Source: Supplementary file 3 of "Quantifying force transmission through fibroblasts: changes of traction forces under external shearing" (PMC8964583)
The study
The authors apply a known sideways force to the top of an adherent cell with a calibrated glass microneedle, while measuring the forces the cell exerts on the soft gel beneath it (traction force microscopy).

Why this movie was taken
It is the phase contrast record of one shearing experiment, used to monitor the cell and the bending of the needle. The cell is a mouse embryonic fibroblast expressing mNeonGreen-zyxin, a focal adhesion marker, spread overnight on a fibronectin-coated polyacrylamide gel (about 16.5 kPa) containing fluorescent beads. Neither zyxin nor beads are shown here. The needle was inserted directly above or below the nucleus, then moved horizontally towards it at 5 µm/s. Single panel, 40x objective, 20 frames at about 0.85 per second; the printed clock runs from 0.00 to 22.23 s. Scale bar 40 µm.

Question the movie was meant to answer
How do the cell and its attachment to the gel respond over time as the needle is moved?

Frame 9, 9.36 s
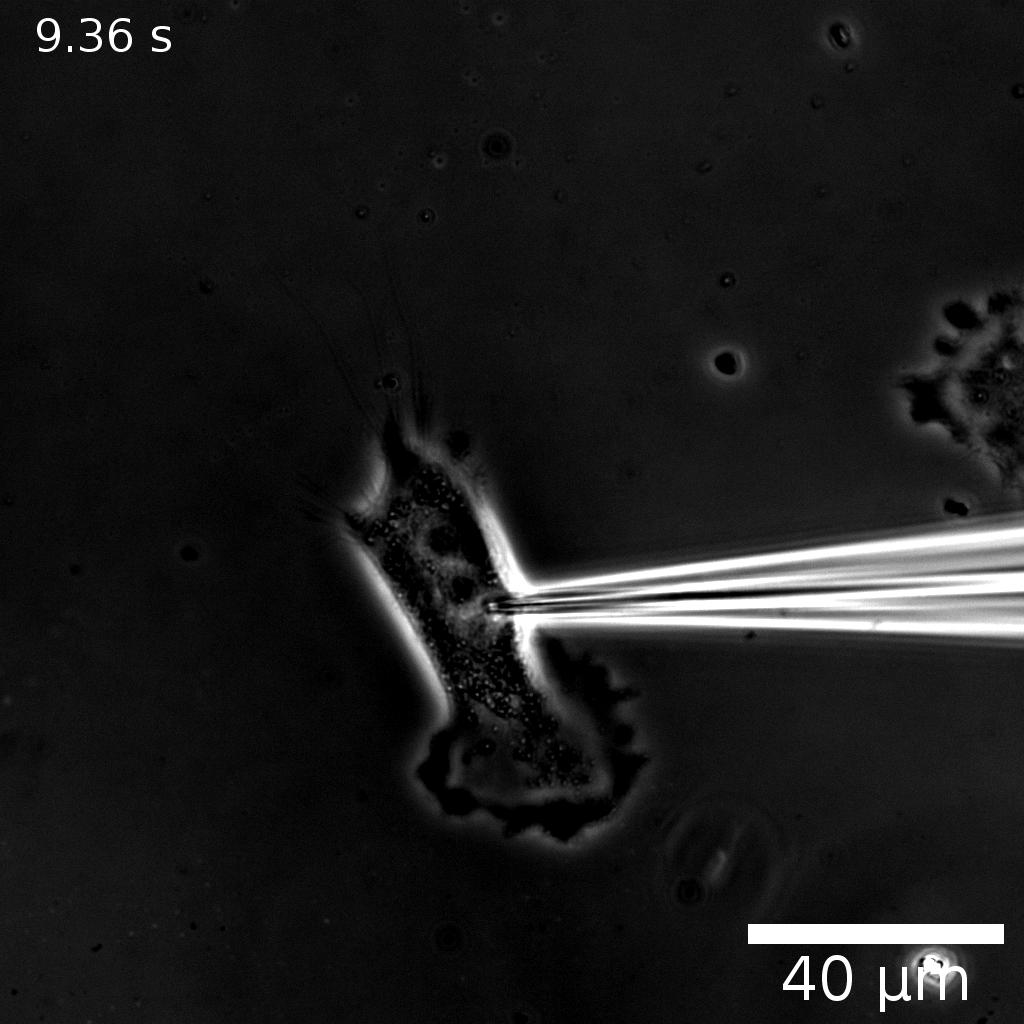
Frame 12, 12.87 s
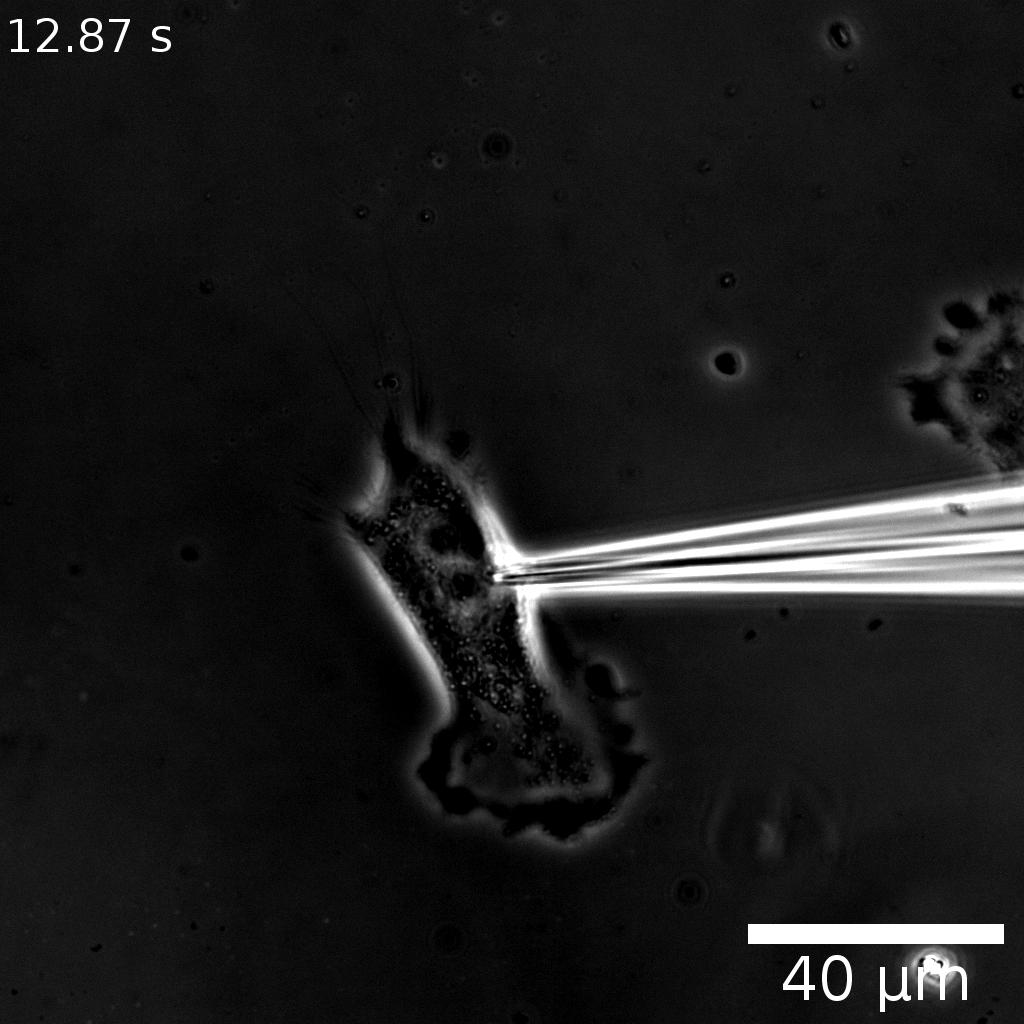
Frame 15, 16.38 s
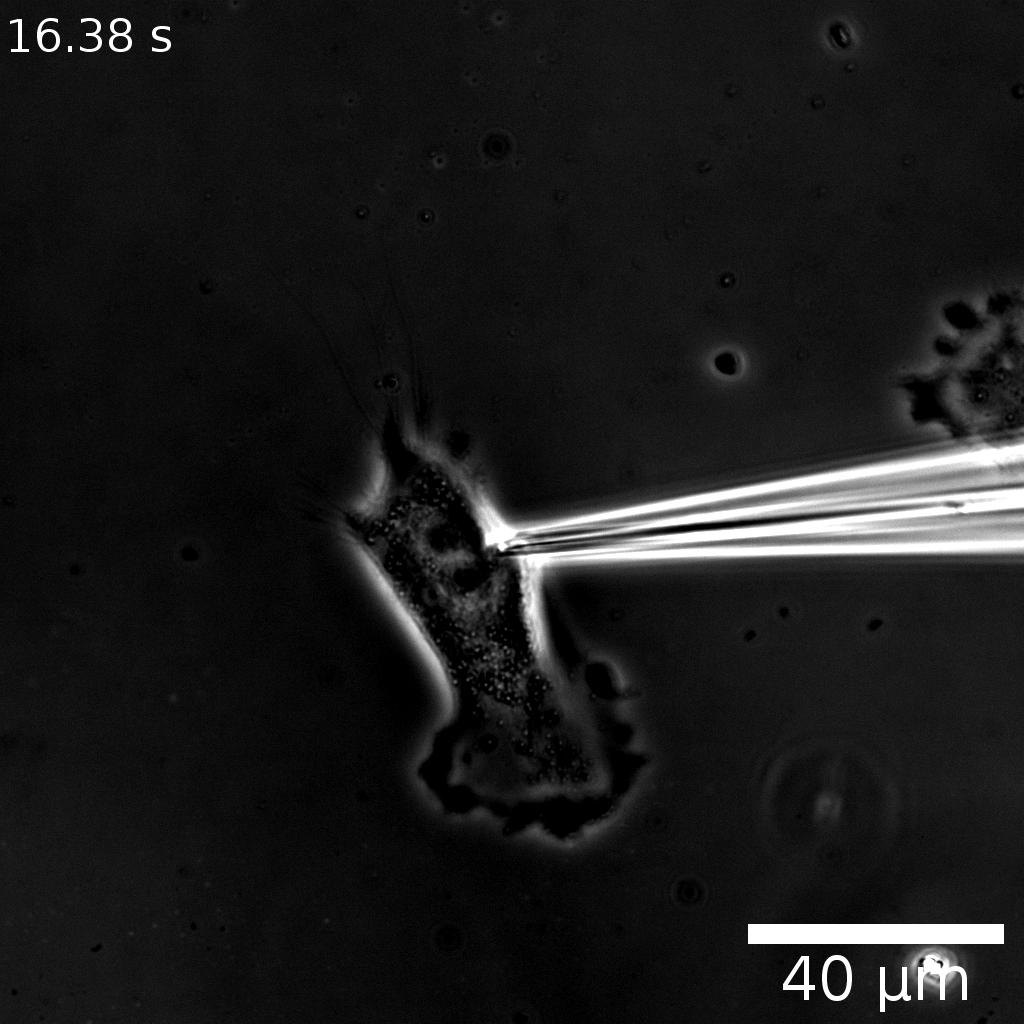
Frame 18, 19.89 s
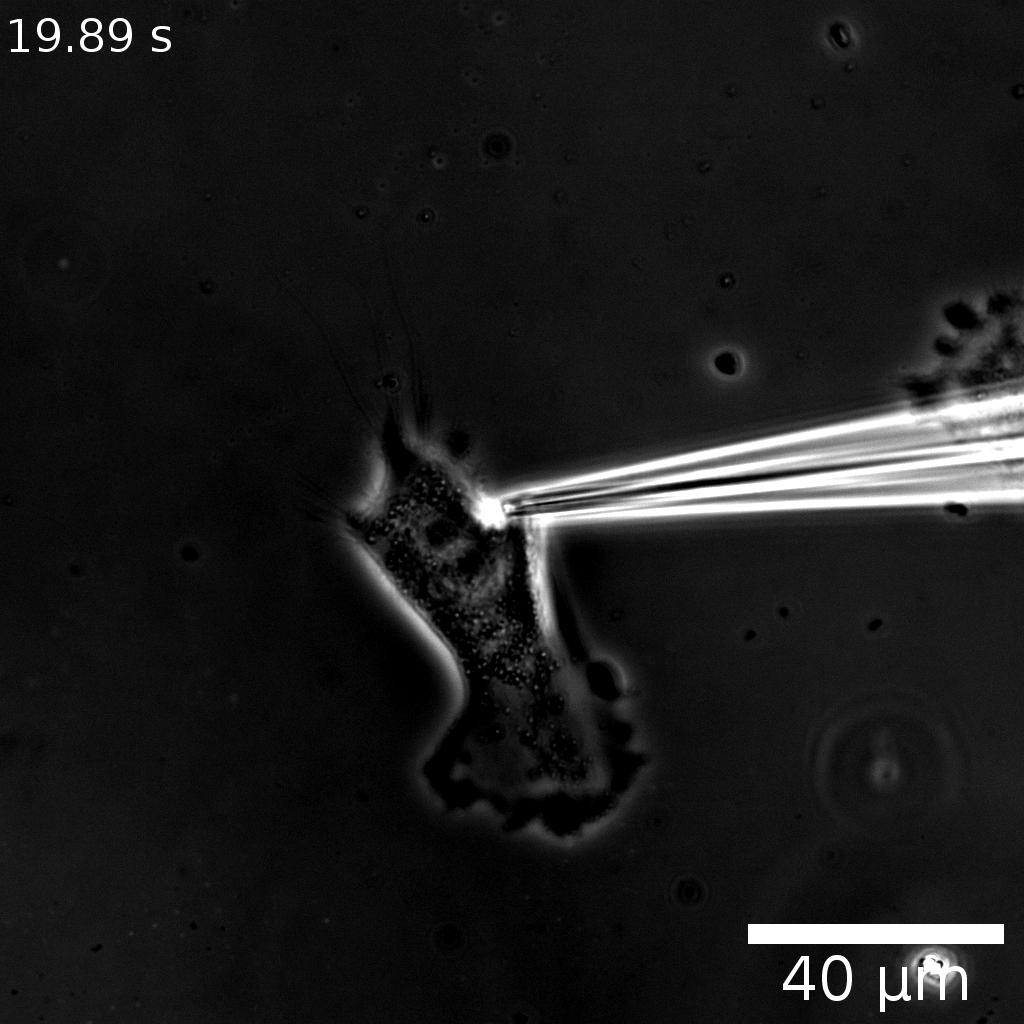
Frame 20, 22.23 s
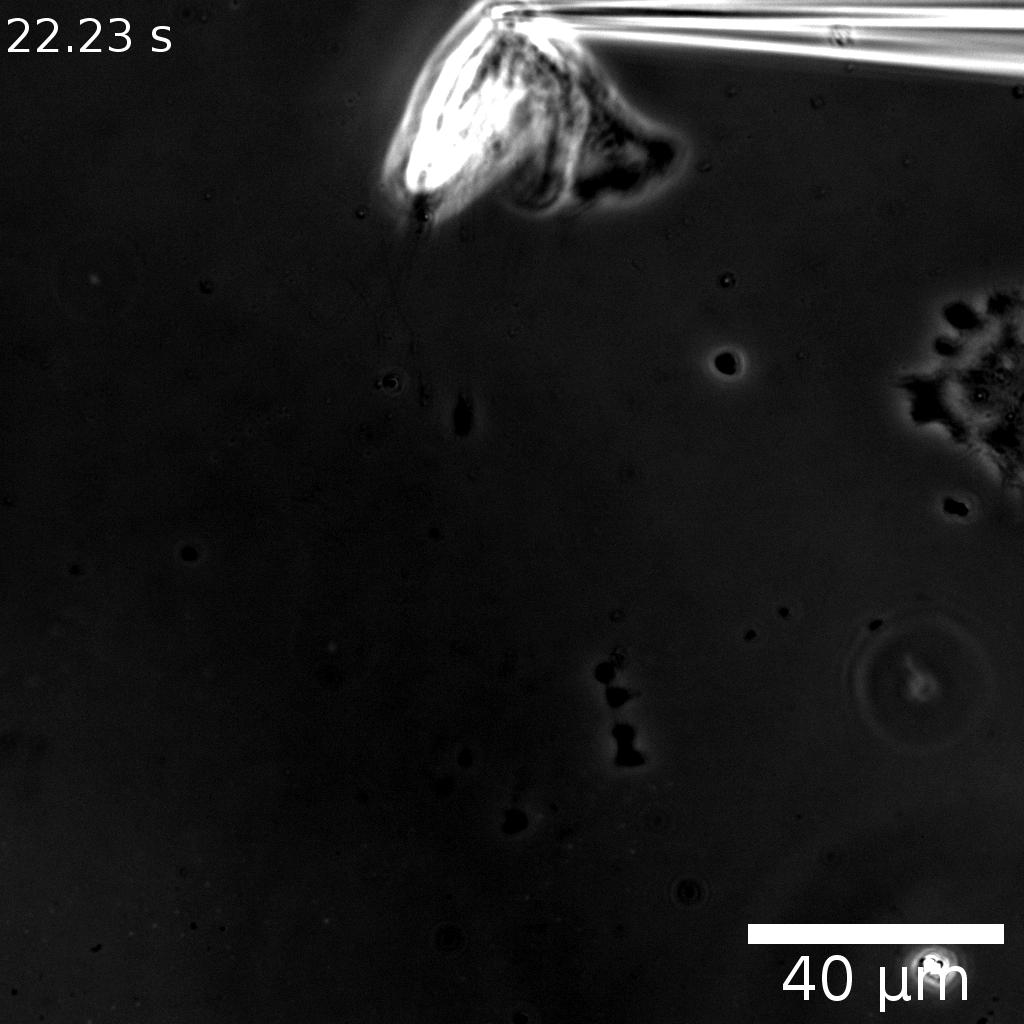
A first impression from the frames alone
The lamella tears around a few needle-side sites, leaving fragments where a fold and spike formed about 10 s earlier. Seen: after the cell is carried off, a short row of dark fragments stays on the gel, closely matching the fold, spike and neighbouring lobes present since about 11.7 s. A smaller remnant lies under the former outer rim. Inference: at these sites attachment to fibronectin outlasted the membrane and cytoplasm above, so failure was cohesive rather than adhesive. The edge that gathered early may mark strongly anchored sites, or anchoring may have strengthened under load. Alternatives are that the fragments were thin lobes sheared off for geometric reasons, or sticky debris.

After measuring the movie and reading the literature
Torn-off cell pieces stay at old edge lobes
In one fibroblast dragged off its gel by a needle, a short row of micrometre-sized pieces stayed behind where the cell edge already had small lobes before the pull, roughly where the authors had outlined adhesions, although most of the outlined spots in that part of the cell left nothing clear.

A glass needle drags one fibroblast until it leaves its gel between 21.06 and 22.23 s. The first reader saw dark fragments left where the edge had earlier folded and proposed that anchorage there outlasted the cell above. The decisive tests, zyxin or membrane in the fragments and gel displacement beneath them, cannot be run: zyxin was recorded only before shearing and the traction reference was taken after detachment. So the cause is untested.

The fragments are real. The field does not drift, and the two masses of the row, 23 and 21 um2, stand many noise widths below background. They lie where edge lobes were: two of two followable lobe edges stay within 4 px from frame 4 to frame 20. Support from whole-margin tests is weaker: the profile matches best at 0 to -3 px in 7 of 8 frames but at +30 px in one, and 7-16% of random shifts overlap as well.

The timing needs correcting. Lobes and spike did not form about 10 s before the tear; they appear as soon as the needle's shadow clears, and the pre-shear zyxin picture already shows the scalloped edge. Only the fold developed during the pull. Nor is the needle side the only place: a 16 um2 piece, perhaps debris, remains near the opposite end, shifted about 4 um, and one 11 um2 piece stays under the bottom rim.

Fig. 6B of the paper outlines predicted adhesions, four of them along this margin. As read by eye, the row fragments lie within 2.4 um of a spot but not one-to-one; after a shift fitted by me, 5 of 5 fragments lie within 1.5 um. Yet 6 of 11 spots have no counted fragment (8 of 11 unshifted). Load does not sort it either: box 1, with the row, carried about 57 nN; box 2 about 99 nN with one main piece; box 3 about 57 nN with none counted, though faint marks there were not scored. Thin lobes shearing off for geometric reasons remain a serious rival or partner.

Residue of some kind is left by 3 of 3 cells, but dense torn lobes by 1 of 3; the other two leave thin, fibre-like marks.

The text and figures examined do not mention remnants; Fig. 3 and some supplementary plots of this cell were not viewed. Nearest opened paper: PMC10200693, membrane and integrin patches left by departing cells without applied force. Searches found no needle-shearing match, which is not proof of absence. This is one new example of a known kind.

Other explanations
1) Geometry: thin, narrow-necked lobes shear off whatever their adhesion (35-40%; can act together with the explanation above). For: lobes are narrow, most outlined spots on the broad bottom rim left nothing. Against: only the weak zyxin-spot match. Not separable here. 2) Anchoring strengthened under load after the fold formed (about 8%). For: patch 1 load rises to failure (Fig. 5F). Against: lobes and outlined adhesions pre-date the pull. Untestable: zyxin was recorded only beforehand. 3) Debris (about 5% for the row; quite possible for the top blob). Against, for the row: lobes are continuous with the cell through frame 19 and coincide in frame 20. 4) Drift, splice or display artefact (under 2%): no drift. 5) The late fold made the remnants (about 10%): two fragments lie near it, the other two of four match lobes that did not arise from it.

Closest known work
Nearest opened: PMC10200693 (passages): integrin clusters with surrounding membrane patches stay on the support when cells migrate or are cold-shock detached. Same: anchored membrane outlasts the cell. Different: dendritic cells mainly, ESCRT rings, no applied force. What is left as new: only that this is seen in one fibroblast sheared by a calibrated needle with regional traction known. PMC8964583 (source, opened): same cell, adhesion outlines and loads; no mention found of material left behind. PMC6857480 (opened by keyword): review of cells under shear; no match for left behind, remnant, cohesive, peeling. Not opened, abstract openings only: PMC10103301 (fluidic force plus traction microscopy), PMC5674152 and PMC11473597 (migrasomes on retraction fibres). From memory, untested: integrin and membrane left by retracting fibroblast tails is classical.

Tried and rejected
Template matching of individual remnants: uninformative (NCC 0.37-0.75, scattered offsets), though the debris control matched at 0 px. Dark-overlap test: weak (7-16% of shifts as good); its rim version had an empty mask and says nothing. Low-threshold segmentation also picks up noise and shading, so small left-side marks are not counted, which may hide real remnants there. Residue totals per movie are inflated by floating debris and a fixed optical ring, so cells are compared by eye only. Top fragment as an in-place remnant: rejected, it shifted ~24 px. Load-driven spike formation: rejected, the spike pre-dates frame 11. Spot-to-fragment match: kept only as weak support, because the shift was fitted and no null model was run.

